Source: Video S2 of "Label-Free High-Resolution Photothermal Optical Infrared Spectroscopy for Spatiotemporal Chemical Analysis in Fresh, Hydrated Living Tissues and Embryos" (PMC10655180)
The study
The authors test whether O-PTIR, which combines a pulsed infrared laser with a 532 nm probe laser, can be used on fresh, hydrated tissues and living embryos, and what the irradiation does to them.

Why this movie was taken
To follow irradiated tissue over time, mouse lungs were filled with agarose and cut into 300 µm slices. Chosen airways were mapped with O-PTIR at 22 or 48% infrared power, and the same airways were filmed before, and 24 and 48 h after. The supporting information lists this file as 48 h after irradiation; which power was used is not clear. Single panel, embossed-contrast transmitted light, no fluorescent marker; colours report no label. 20× objective, stated capture rate 30 Hz; playback speed is not given. Scale bar 20 µm. The white arrow, at the edge of the airway, is not explained. No clock is printed.

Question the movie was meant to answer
What is the state of ciliary activity in this airway at this time after irradiation?

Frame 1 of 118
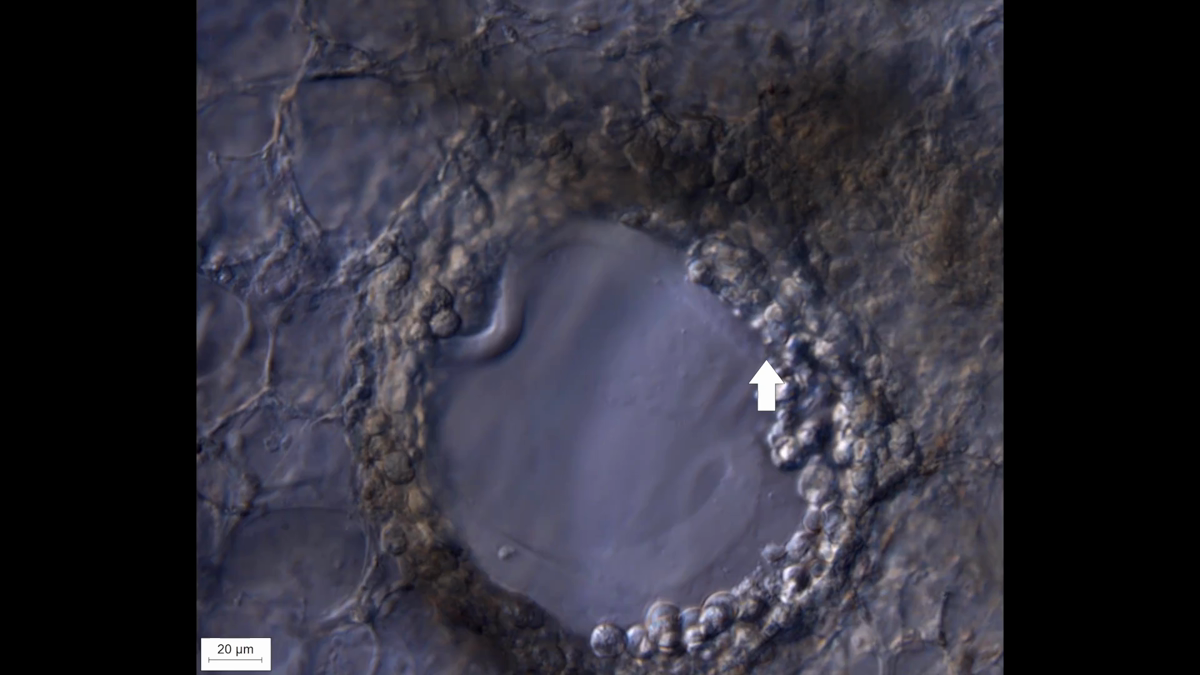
This is a small mouse airway, about 130–140 µm across, in cross-section, with the thin alveolar septa of the surrounding lung forming a lacy mesh around it. In mouse bronchioles generally, the lining mixes multiciliated cells with dome-topped secretory club cells. Axonemal dyneins burn ATP to slide microtubule doublets and bend each cilium, and coordinated beating, typically around 10–20 Hz when warm, sweeps mucus and debris along the airway. Beating therefore tests whether ciliated cells still have energy, intact axonemes and attachment to the wall, here reportedly 48 h after infrared mapping.

The airway keeps its overall ring shape, but its lining looks disturbed. Along the arrowed side and the adjoining lower wall, cells are rounded, loosely clustered and bulging into the lumen instead of forming a smooth columnar sheet; the opposite wall is flatter, with some round cells. Club-cell domes may explain some bulges, but such separate spheres more likely reflect blebbing, rounding up or shedding of stressed cells. Irradiation, slicing and two days of culture could each contribute, and without the earlier films I cannot separate them. The smooth material in the lumen may be residual agarose. No clear ciliary fringe stands out, but one still frame cannot show whether cilia are beating.

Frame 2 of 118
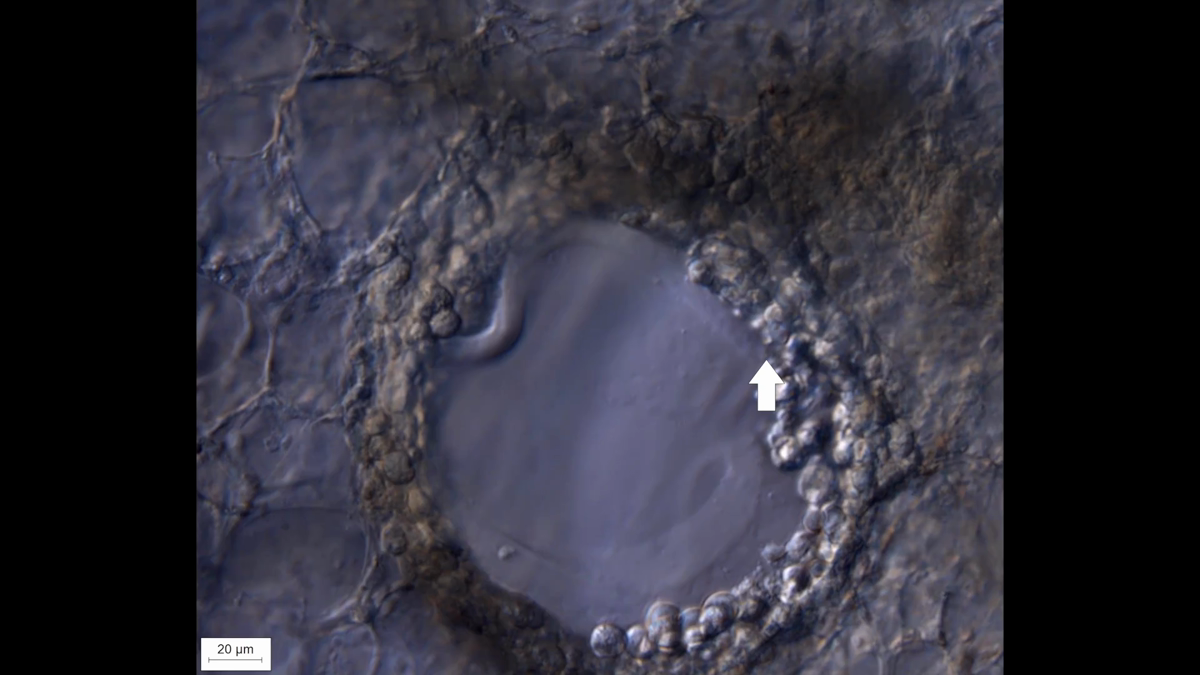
The airway wall as a whole is still over this single step: the rounded cells below the arrow, the lower-wall cells and the small particles in the lumen keep their outlines and positions. The one place that draws attention is a pair of rounded cells just above the arrow tip, which shifts by roughly 0.05–0.1 µm relative to the tissue around it. That is several times the typical change elsewhere, but a few other spots change as much, so one step cannot separate it from noise.

If neighbouring frames are one 30 Hz exposure apart, about 33 ms, a cilium beating at 10–20 Hz would pass through a third to two thirds of its cycle. No fringe of that kind is resolved, and single cilia may be too fine to see here. The force they exert on nearby cells could be easier to detect. The still particles say little about flow, because they may sit in residual agarose, and stillness elsewhere does not show that those cells are dead.

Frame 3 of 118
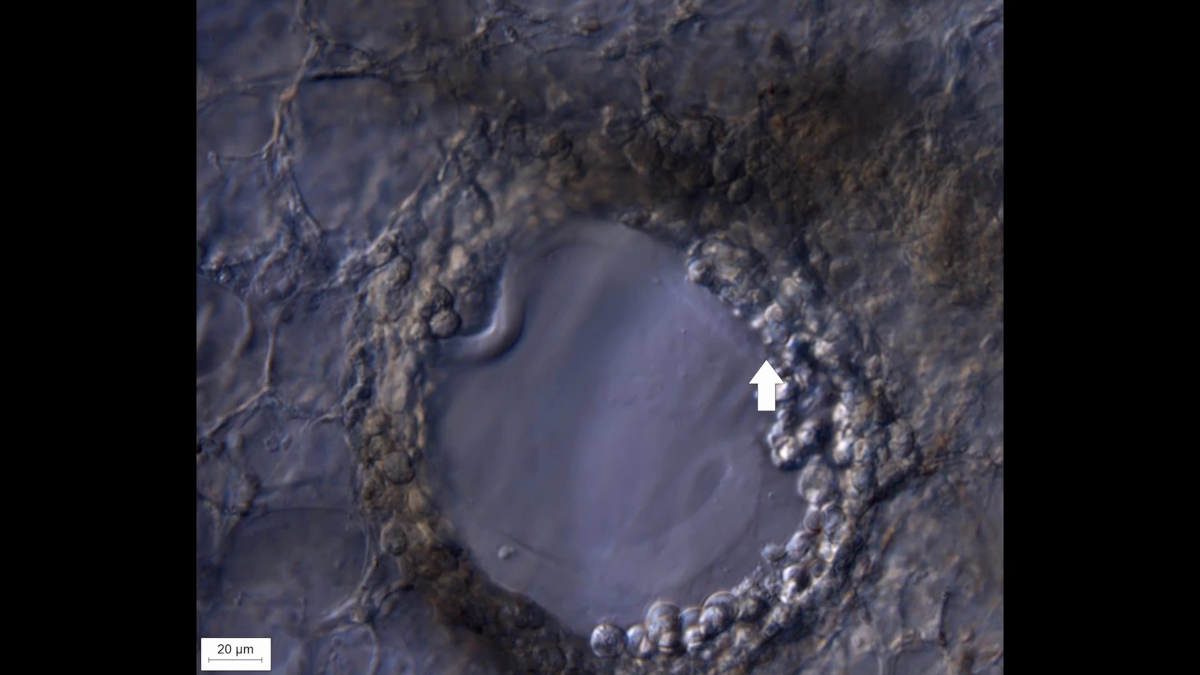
Two rounded cells just above the arrow now move on their own, while the rest of the lining holds still. Across these three frames, about 67 ms at the stated capture rate, they shift back and forth by roughly 0.06 µm relative to surrounding tissue, against about 0.01 µm typically elsewhere. Something local is therefore pushing them. In an airway the obvious candidate is ciliary force, either from cilia these cells still carry or from a neighbour beating against them, but no individual cilium is resolved.

Three positions cannot yet show a rhythm, and a loosely tethered cell could also be shaken by thermal motion. The other rounded cells, beside and below the arrow and along the lower wall, show no such independent movement. Their unchanged shapes add little, because blebbing and shedding typically take seconds to minutes or longer.

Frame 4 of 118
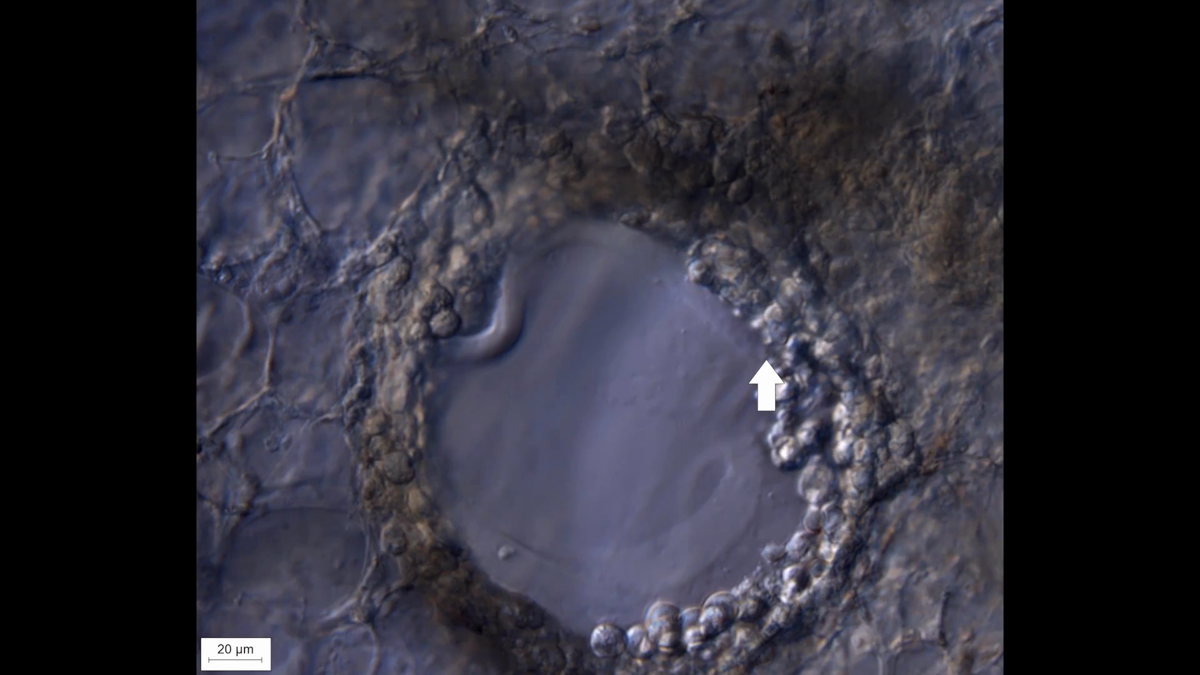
The pair of rounded cells above the arrow keeps shifting relative to its neighbours, by about 0.07 µm rms and locally up to 0.13 µm over these four frames. The wall elsewhere typically moves by only about 0.01 µm. The movement stays in one place, which makes whole-slice shaking an unlikely explanation: a shaken slice would carry the other loose spheres with it.

The frames cover about 100 ms at the stated capture rate, one to two cycles at 10–20 Hz. Cooling slows cilia, in mouse trachea from about 18 Hz at 37 °C to 13 Hz at room temperature and 7 Hz at 15 °C (PMC4199259), so even a cool slice should have completed most of a beat. Along the rest of the lining nothing of that kind appears. If the smooth lumen material is agarose touching the wall, it could hold back cilia whose dynein motors still work, so quiet stretches do not point specifically to irradiation damage.

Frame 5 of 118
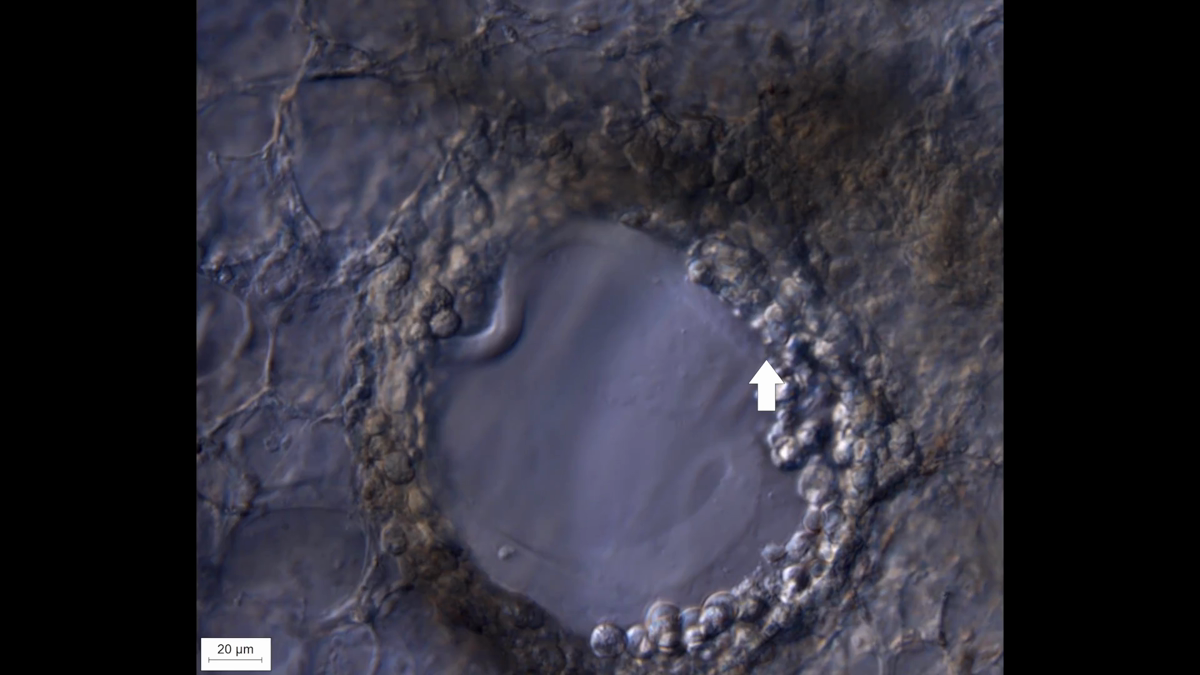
The cells above the arrow are being jostled, while the rest of the lining is quiet. Over these five frames, about 133 ms at the stated capture rate, the pair moves about 0.06 µm rms relative to the tissue around it, and no other part of the wall moves as far.

This is the indirect sign expected where cilia still beat: their force makes loosely attached cells tremble even when the cilia themselves are too fine to see. It suggests that at least one ciliated cell here still makes ATP and has working axonemes, although thermal jitter of a weakly held cell has not been excluded. The larger spheres along the lower wall and those below the arrow do not tremble independently. Either little ciliary force reaches them, or gel and firm attachment hold them. Whether cells there have lost cilia, run short of ATP or died remains unresolved.

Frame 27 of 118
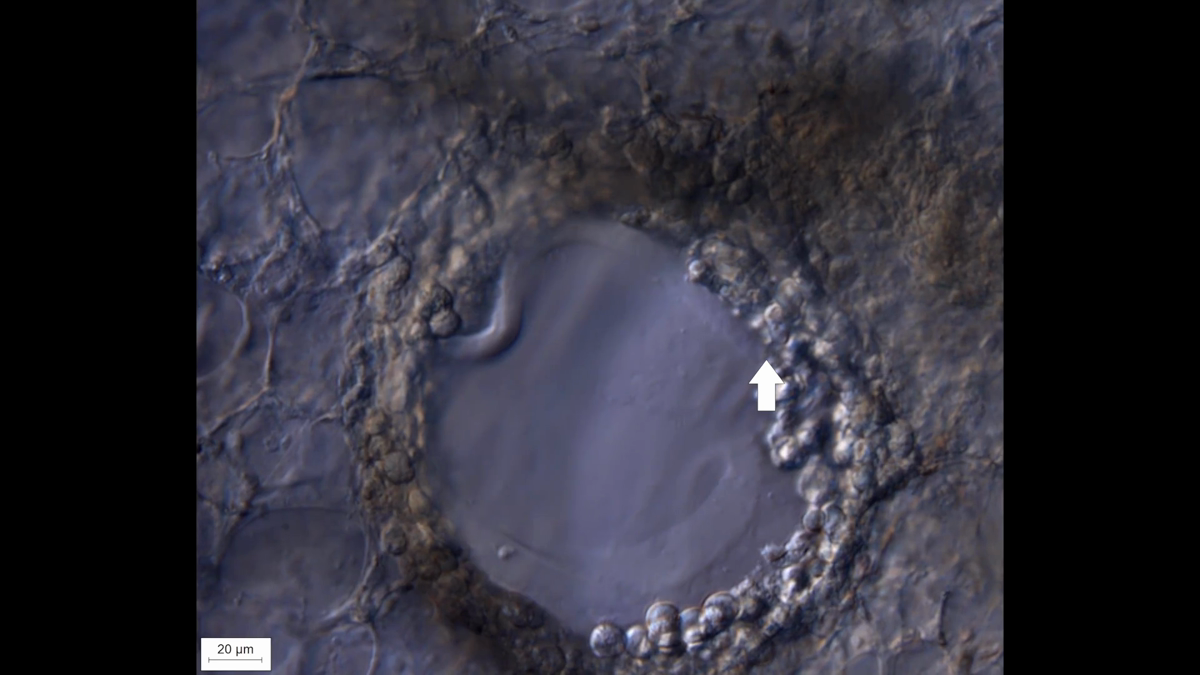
The pair of cells above the arrow goes on trembling through this interval, about 0.73 s at the stated capture rate, by about 0.07 µm rms relative to surrounding tissue, while no cell detaches or blebs further. Around frames 13–15 the whole slice jumps by about 0.1 µm and returns. Alveolar septa and both airway walls move together then, so that jolt is mechanical and says nothing about cilia. A slow focus change follows, sharpening the lower spheres while the septa blur.

The specks in the lumen, including the one near the lower wall, have moved less than about 1 µm. Mouse tracheal cilia carry free particles at about 35 µm/s at 37 °C (PMC4199259). So the activity above the arrow drives little flow here, or residual agarose holds the specks, which is plausible given their fixed spacing. The picture so far is one small moving patch in an otherwise quiet lining.

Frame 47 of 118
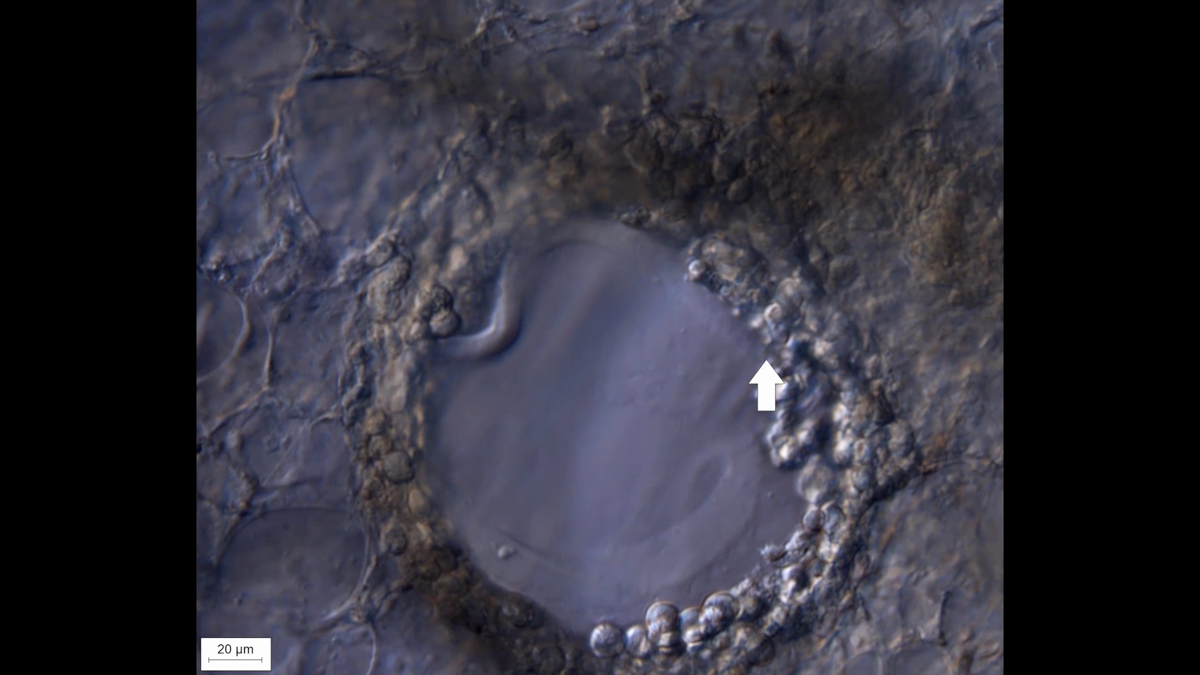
The cells above the arrow are still being driven: over another 0.67 s at the stated capture rate they move about 0.09 µm rms against their surroundings, with swings of up to about 0.4 µm, while the rest of the wall stays near 0.02 µm. The round cell and the cell mass touching it move together, as if pushed as one body. That fits cilia on or under one of them better than separate shape changes in each. A second, much weaker flutter lies deeper in the wall beside the arrow, but it barely exceeds the background.

The particle near the lower wall has moved less than about 0.5 µm, so if it is free in fluid, steady flow there is below about 1 µm/s. If it is trapped in agarose, it says little about cilia. This argues against coordinated transport but fits isolated beating. Each ciliated cell powers its own axonemes, so a surviving cell can beat beside injured neighbours without moving the lumen contents.

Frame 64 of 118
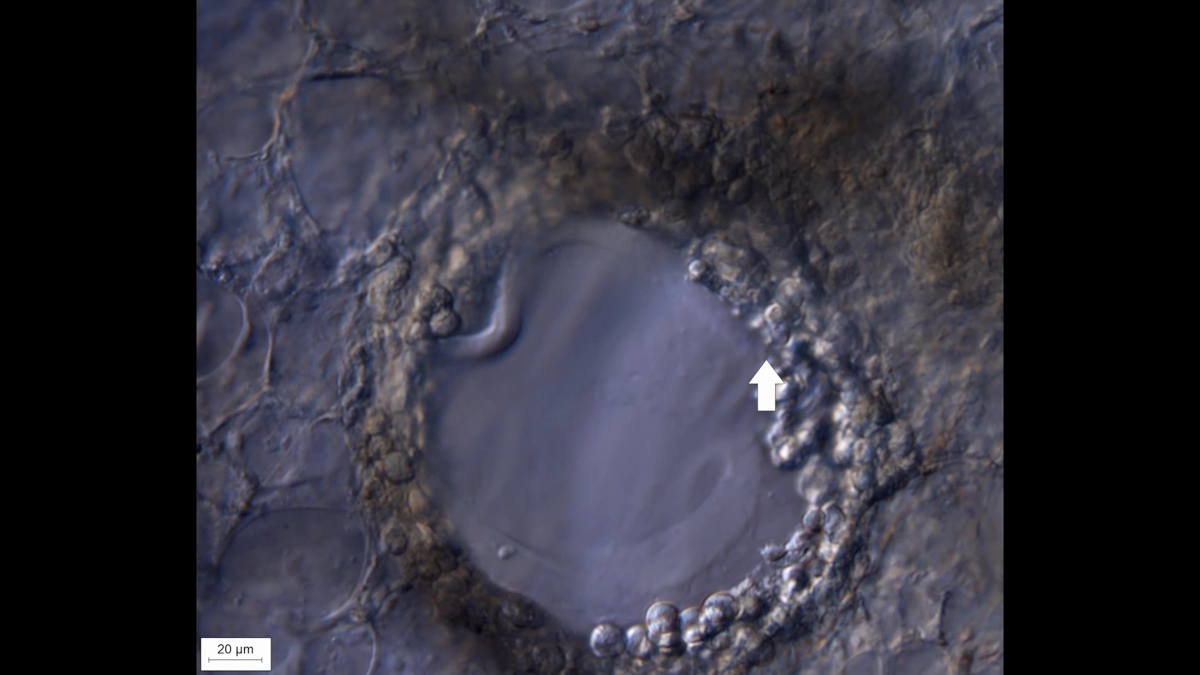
Local movement continues above the arrow over another 0.57 s at the stated capture rate, about 0.07 µm rms, and nowhere else in the lining is it matched over a comparable area. The rounded cells below the arrow and along the lower wall stay attached to their neighbours, and the lumen specks hold their spacing, so there is still no sign of transport.

Cell surfaces help explain the contrast. Mouse airway cilia are typically about 5 µm long and densely packed, so an intact tuft seen side-on should form a visible fringe. The large spheres on the lower wall instead show smooth, bare outlines and are probably club cells, or injured cells that have rounded up and lost their cilia. The moving pair is also rounded and shows no resolvable fringe, so its cilia may be few, short, facing the focal plane or borne by a hidden neighbour.

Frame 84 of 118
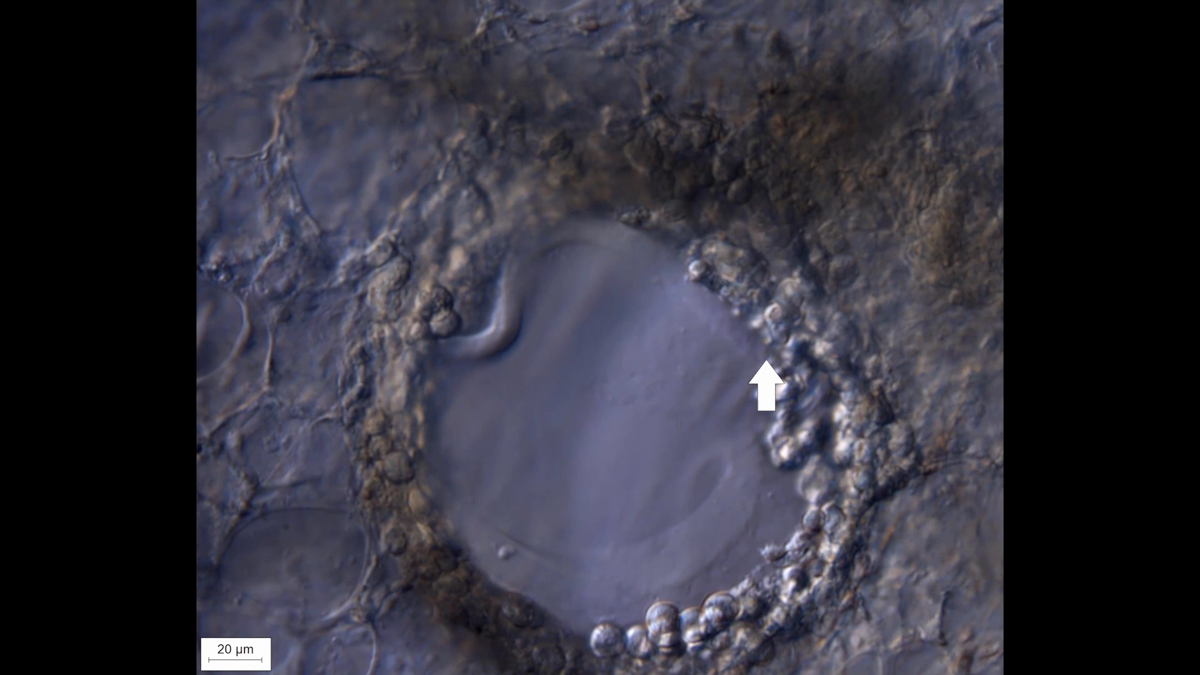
The cells above the arrow tremble more strongly in this interval, about 0.09 µm rms with swings approaching 0.5 µm, while the wall elsewhere stays near 0.02 µm. The movement is now long enough to show a rhythm: up to about frame 67 it recurs near 5 times per second, with more movement near 15. A loose cell jittering thermally would show no preferred rate, so active beating is the better explanation. The true rate is uncertain, because at 30 Hz any beat above 15 Hz would appear falsely slow. The whole slice also shivers faintly at about 9 Hz, but neighbouring cells share that, so it is not ciliary.

The lower wall's spheres, roughly 8–15 µm across, are as large as whole epithelial cells or larger, whereas ordinary membrane blebs are usually only a few micrometres. They are more likely rounded-up cells or large club-cell domes. A ciliated cell that loses its place in the sheet cannot contribute to coordinated clearance even with working dyneins.

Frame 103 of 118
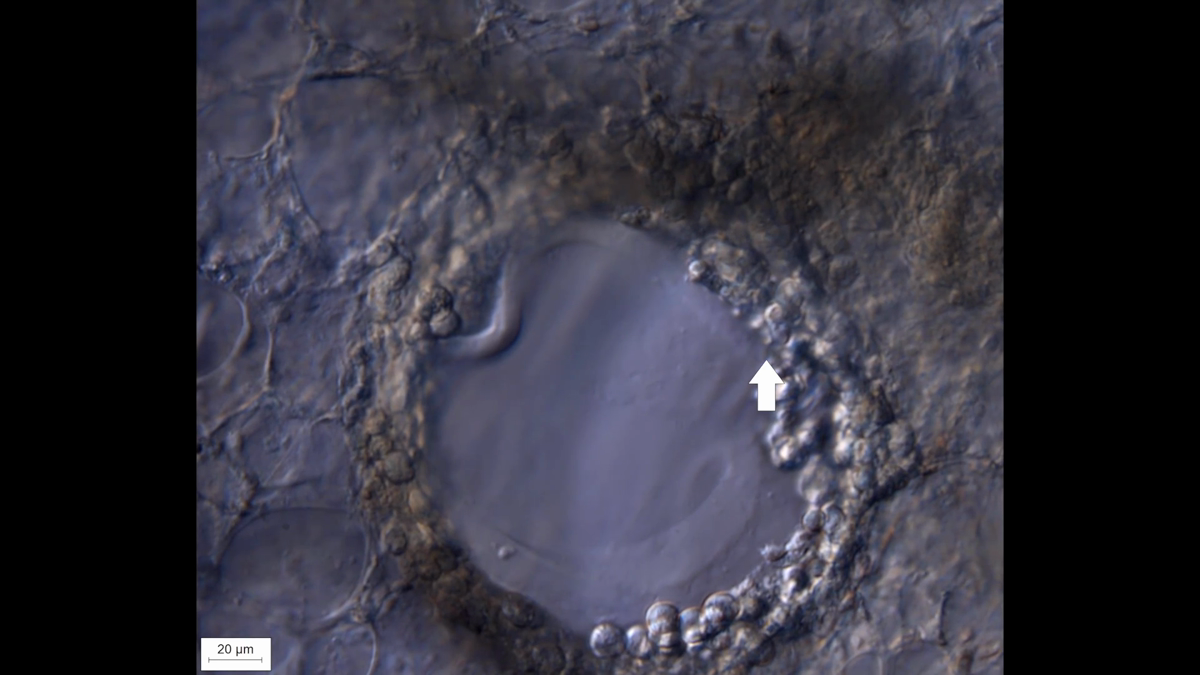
The cells above the arrow keep trembling over another 0.63 s at the stated capture rate, a little less strongly, at about 0.06 µm rms against about 0.02 µm elsewhere. The other rounded cells keep their contacts and show no independent movement.

The lumen specks tell us more about their surroundings than about cilia. A free 1 µm particle in watery fluid would typically wander about 1 µm in this interval by Brownian motion alone, yet the smallest specks, including one close to the rounded cells on the lower arrowed side, show no such drift. They are therefore probably held in residual agarose or mucus, or stuck to a surface. That weakens still particles as evidence against flow: beating at the arrow could stir nearby fluid without reaching them. The contrast within the lining is firmer evidence, because the moving pair shows that local motion can be detected here, and most of the ring shows none.

